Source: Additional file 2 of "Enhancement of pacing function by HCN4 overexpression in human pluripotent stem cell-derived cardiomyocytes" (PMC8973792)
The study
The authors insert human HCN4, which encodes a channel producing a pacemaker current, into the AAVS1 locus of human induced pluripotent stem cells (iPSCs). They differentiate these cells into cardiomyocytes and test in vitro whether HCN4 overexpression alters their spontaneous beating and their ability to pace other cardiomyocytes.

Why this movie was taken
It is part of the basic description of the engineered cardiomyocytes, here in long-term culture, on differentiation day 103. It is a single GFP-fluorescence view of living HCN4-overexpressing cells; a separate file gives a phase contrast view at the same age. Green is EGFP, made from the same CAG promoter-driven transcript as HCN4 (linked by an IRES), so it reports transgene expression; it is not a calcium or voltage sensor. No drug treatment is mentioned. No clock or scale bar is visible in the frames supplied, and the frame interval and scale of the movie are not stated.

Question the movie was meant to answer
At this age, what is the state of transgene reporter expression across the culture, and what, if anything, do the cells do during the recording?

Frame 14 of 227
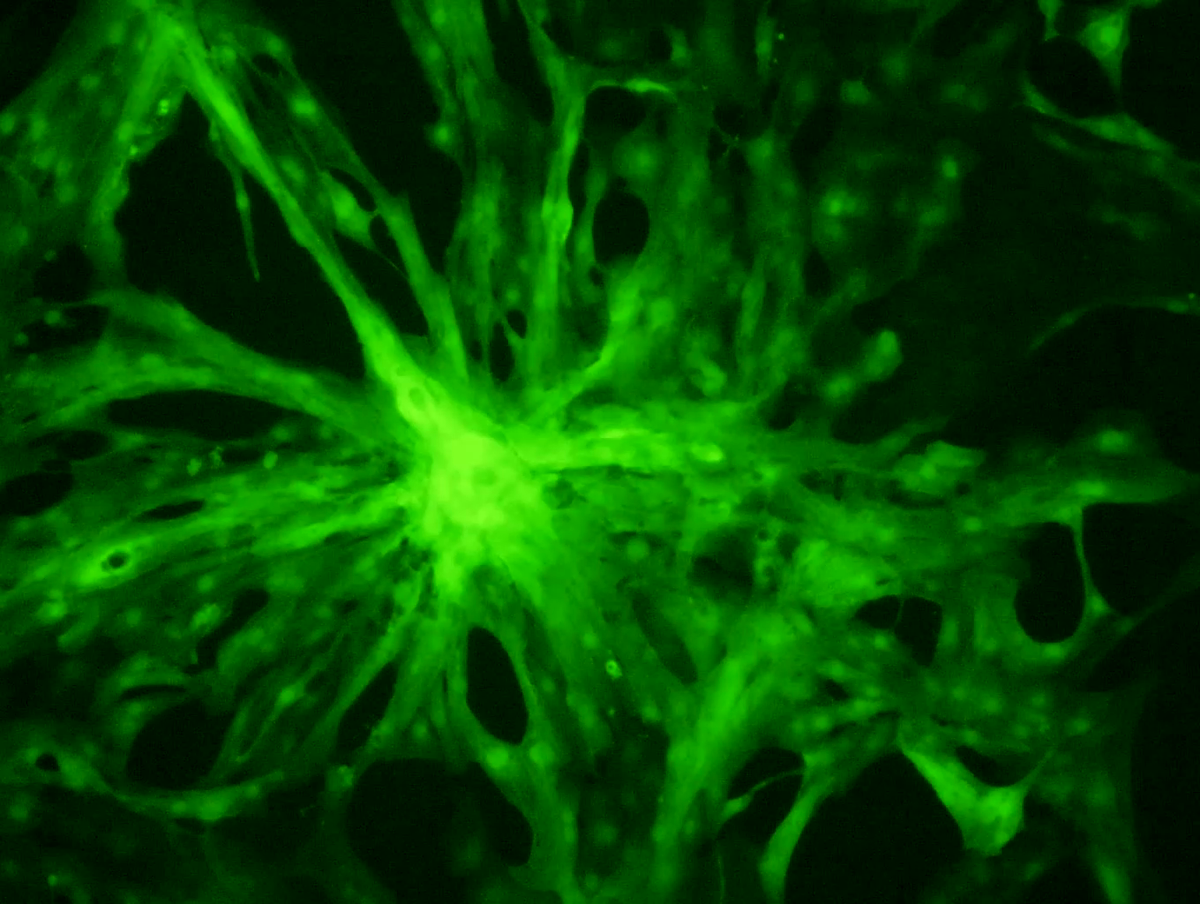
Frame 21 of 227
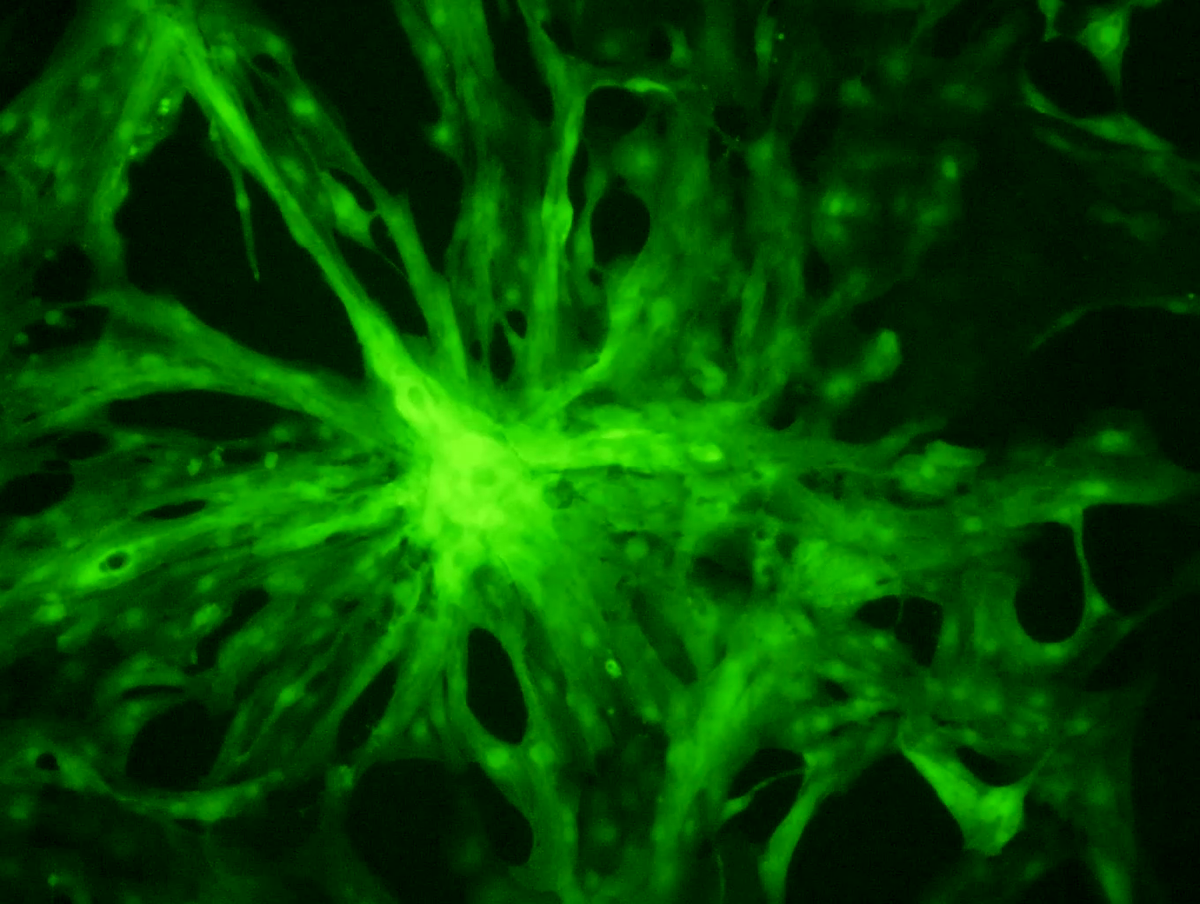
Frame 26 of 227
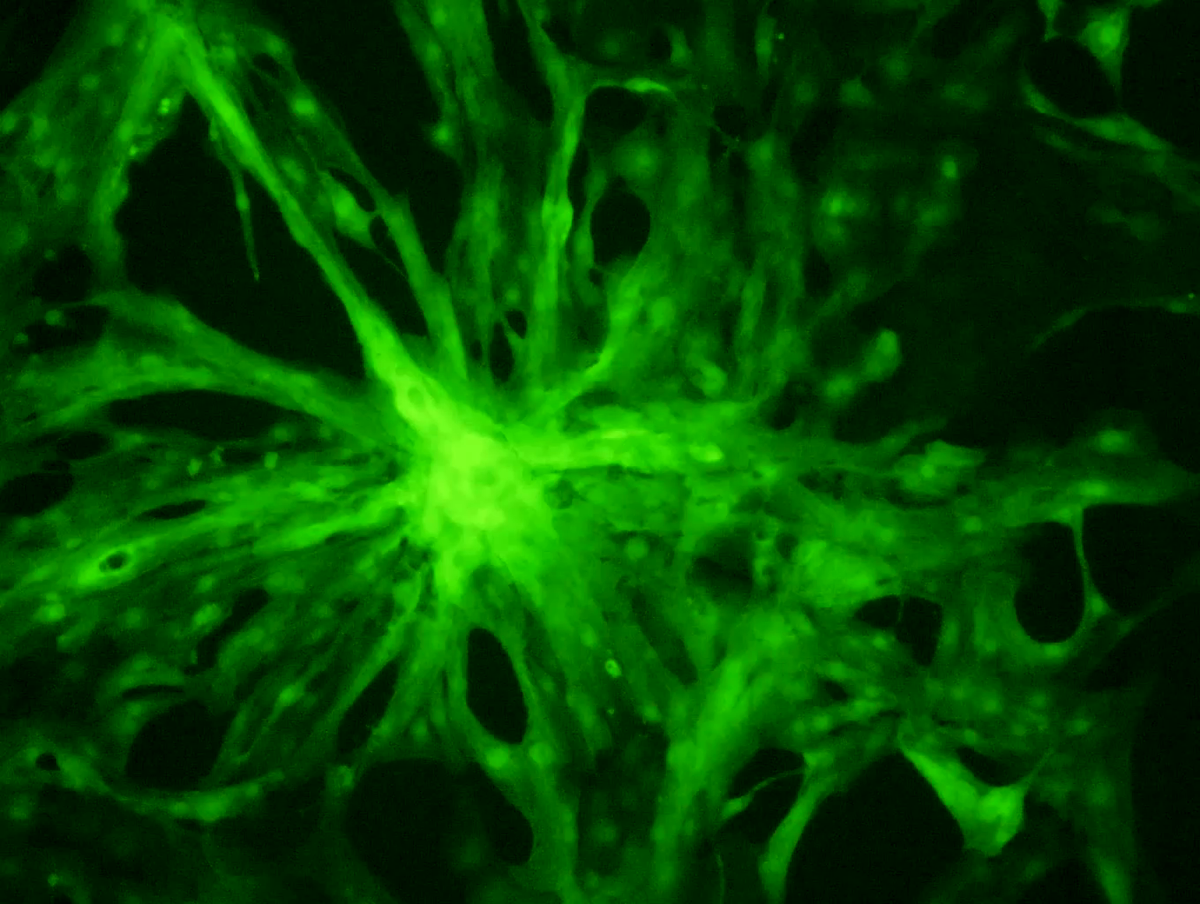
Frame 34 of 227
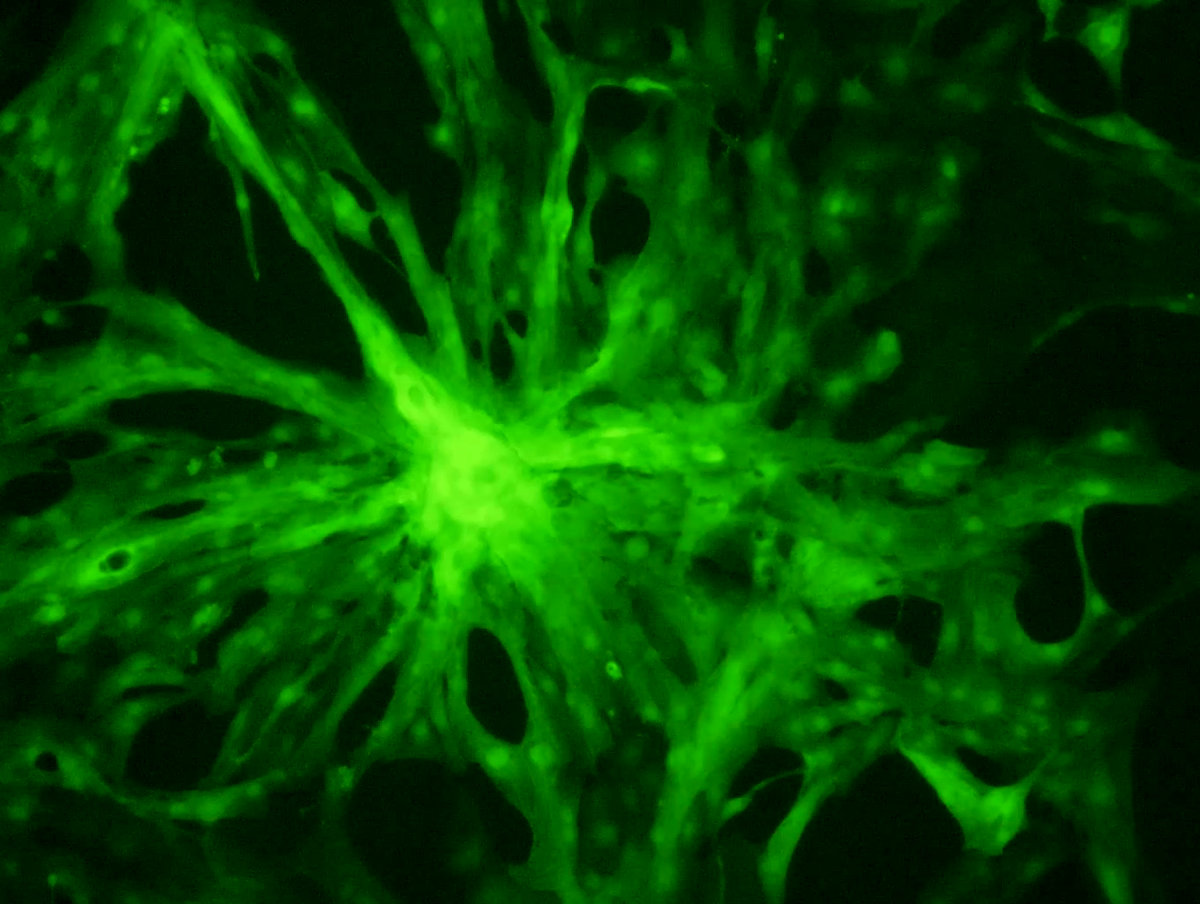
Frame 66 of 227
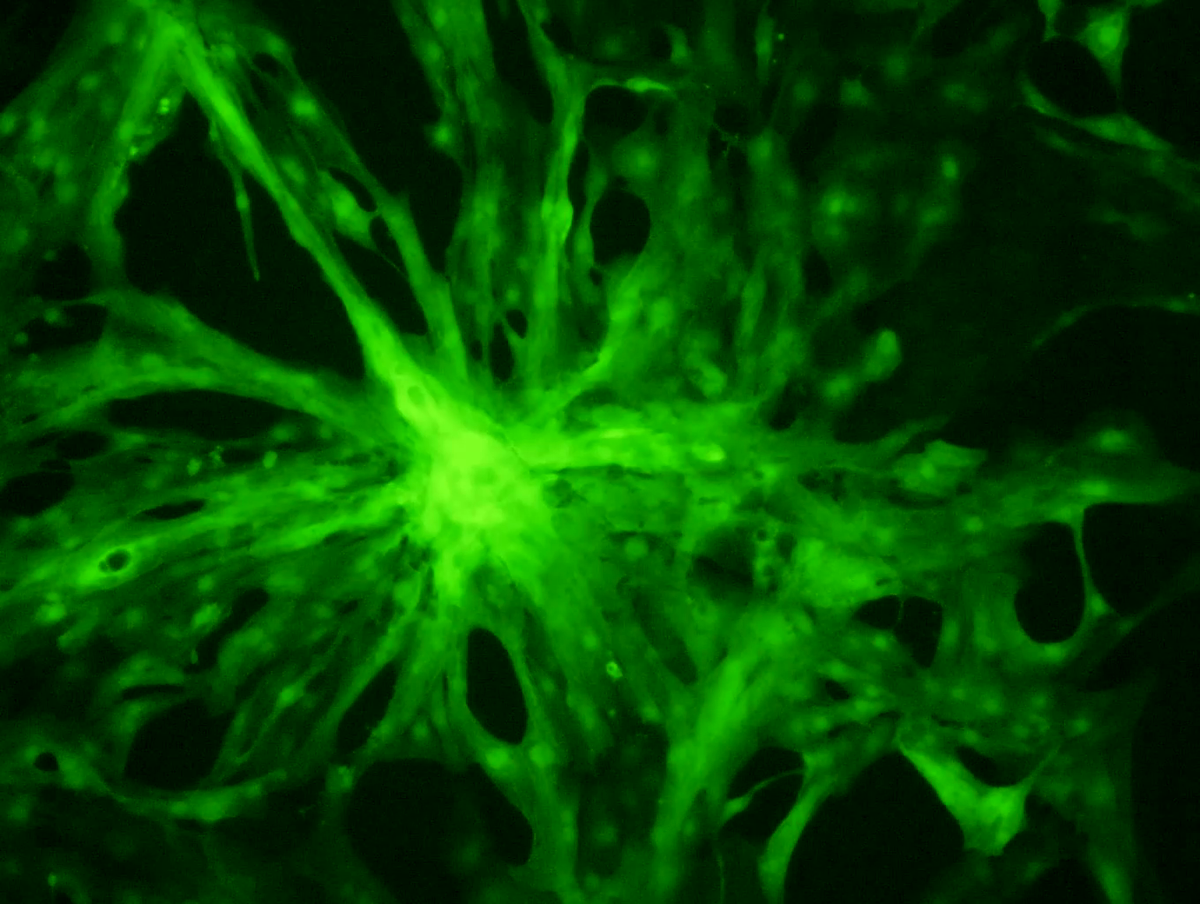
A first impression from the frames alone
Neighbouring regions shorten and release in a fixed, staggered order on every beat. The layered cells move outward first and are nearly back at rest while the bright cell in the bundle is still reaching its farthest pull toward the hub; they then cross rest toward the hub. The order repeats in all four complete beats (late bundle peaks near frames 27, 78, 130 and 181), so it is a stable property of the network. A single excitation wave crossing a small field normally takes less time than a delay of about two camera images, if playback is near real time, so plain conduction delay is not the only candidate. Inference: regional differences in calcium removal, stiffness or load, or a strong region stretching a weaker one that shortens once the opposing pull fades.

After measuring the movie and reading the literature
Heart-cell neighbours pull and release in staggered order
In one beating patch of human stem-cell heart cells, a group of cells moved outward early in all four complete beats filmed and swung back while or just after its neighbour was pulled the other way, most likely because unevenly timed contractions tug on each other, as is already known for cells on hard dishes.

The staggered movement is real in this one field; its cause is untested. There is no voltage, calcium or cutting experiment, and a delay model fits the strain traces better than I first stated.

The 227 frames hold about 35 real images, roughly eight per beat. Comparing regions inside the same image avoids most timing trouble. In 4 of 4 complete beats the layered cells have moved 3.3-3.6 px away from the hub in the first moving image, while the bright bundle cell has made about half its pull. Two images later the bundle cell peaks (2.2-2.5 px) and the layered cells keep 0-29% of their excursion. One image later they lie 1.6-1.9 px on the hub side of rest; rest scatter is about 0.05 px. Phase contrast of the same field gives the same order in 4 of 4 beats at another sampling phase. The two regions start nearly together, so the stagger is mainly in peak and release.

Strain shows an early-shortening region beyond the layered cells, a later one on the hub side, and a bridge between them stretched by 3.4-3.9% in 8 of 8 beats over the two movies. That stretch while both sides shorten is the best evidence for mechanical interaction: unequally timed contractions pulling on one another. I put this at about 65%.

Evidence against: one scaled time shift carries the early region's strain onto the later regions with R2 of 0.86-0.94, so delayed activation remains open at about 20%. The fitted shifts disagree between pairs and movies, and displacement reversal fits less well. In phase contrast the layered cells remain hubward after the hub-side strip has almost recovered, 4 of 4 beats, so the last part of their swing is probably recoil or late shortening, not a hub-side pull. GFP and phase also disagree on whether tissue beyond them lengthens past rest.

HCN4 is probably not required: one non-overexpressing day-27 movie also has repeatable local timing (shape correlation 0.73-0.87), though its peak order is much less stable (0.43). Age and plating differ.

None of the source paper's six figures plots this; the passages read use the movie for EGFP expression only. The nearest known work, PMC9299844, reports beat-constant, regionally different, multiphasic contraction on rigid dishes despite uniform action potentials, and models it as strong cells stretching neighbours. PMC7511828 reports contraction order departing from excitation order. What is left is a further example in one old hub-and-strand culture, of modest interest. Fast voltage or calcium imaging with motion, then cutting the bridge, would decide.

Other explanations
1. Delayed activation or conduction, about 20% as main cause. For: scaled time-shift fits, R2 0.86-0.94, and a small onset lead of L. Against: L versus B fits less well (0.83, 0.88) and L reverses past rest, 4 of 4 beats in each movie, while B does not in GFP; fitted shifts differ between region pairs and between the two movies (2-10 frames), and the L/B onset lag is only about 2 frames. Without voltage it stays open.
2. Recoil or late own shortening of L and the bridge: about 50% as a contributor to the late excursion. For: phase contrast, 4 of 4 beats, above. Against as the sole cause: it does not explain the early outward pull or the staggered peaks.
3. Duplicated frames or camera readout, about 2%. Against: regions are compared within the same image, and a second recording at another sampling phase agrees, 4 of 4 beats.
4. Tilt or out-of-plane motion, about 10%. Both movies are projections, so it is not excluded.
5. A specific HCN4 effect, about 3%. One non-overexpressing day-27 movie has repeatable local timing too (shape correlation 0.73-0.87), but of another age and plating, and the same peak image only 0.43 of the time.

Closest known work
PMC9299844 (J Physiol 2021; opened by passages) is nearest. Same: hiPSC-cardiomyocyte monolayers on rigid plastic or glass have neighbouring areas with different, multiphasic contraction, constant from beat to beat, with synchronous starts and near-identical action potentials; their model has high-calcium cells shortening while neighbours are stretched, then roles shifting. Different: uniform patches, no HCN4, with voltage and calcium. Left as new: only the signed displacement and strain of one day-103 hub-and-strand field.
PMC7511828 (Front Cell Dev Biol 2020; opened by passages): contraction order need not follow excitation; relaxation starts at the sheet centre, which may be passively stretched. Same idea, different geometry.
PMC13574337 (seen only in search; not opened): sarcomere heterogeneity on stiff substrates; a lead.

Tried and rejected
Withdrawn after the check: 'a pure delay is not seen' (shifted strain traces fit at R2 0.86-0.94).
Not agreeing between movies: tissue beyond L lengthens past rest in GFP (+0.6 to +1.3%, 4 of 4) but not in phase (-0.1 to -0.3%, 4 of 4); B overshoots outward in phase (+0.2 to +0.5 px) but not in GFP; the hub-side strip's early stretch is much smaller in phase, and by L's peak image there it is already -0.2 to -0.7%. The movies sample different moments of the beat, which may explain part of this.
Against generality: at day 27 the same peak image recurs at 0.43 (control) and 0.78 (HCN4), versus 0.81 and 0.96 at day 103; HCN4 day-27 shape correlation is 0.57-0.94. A global-reference opposite-phase count was discarded because it counted drift.
Method limits: whole-field flow was noisy in dark areas; the first phase reference was biased and replaced; one multi-radius run gave no output. Radius 6 and 12 agree for B, L and the strip; the printout for larger radii was cut off, so those are not claimed.
Seconds are inferred: file 4 beats about every 35 frames, close to the paper's 13.2 per 15 s if playback is 30 fps.

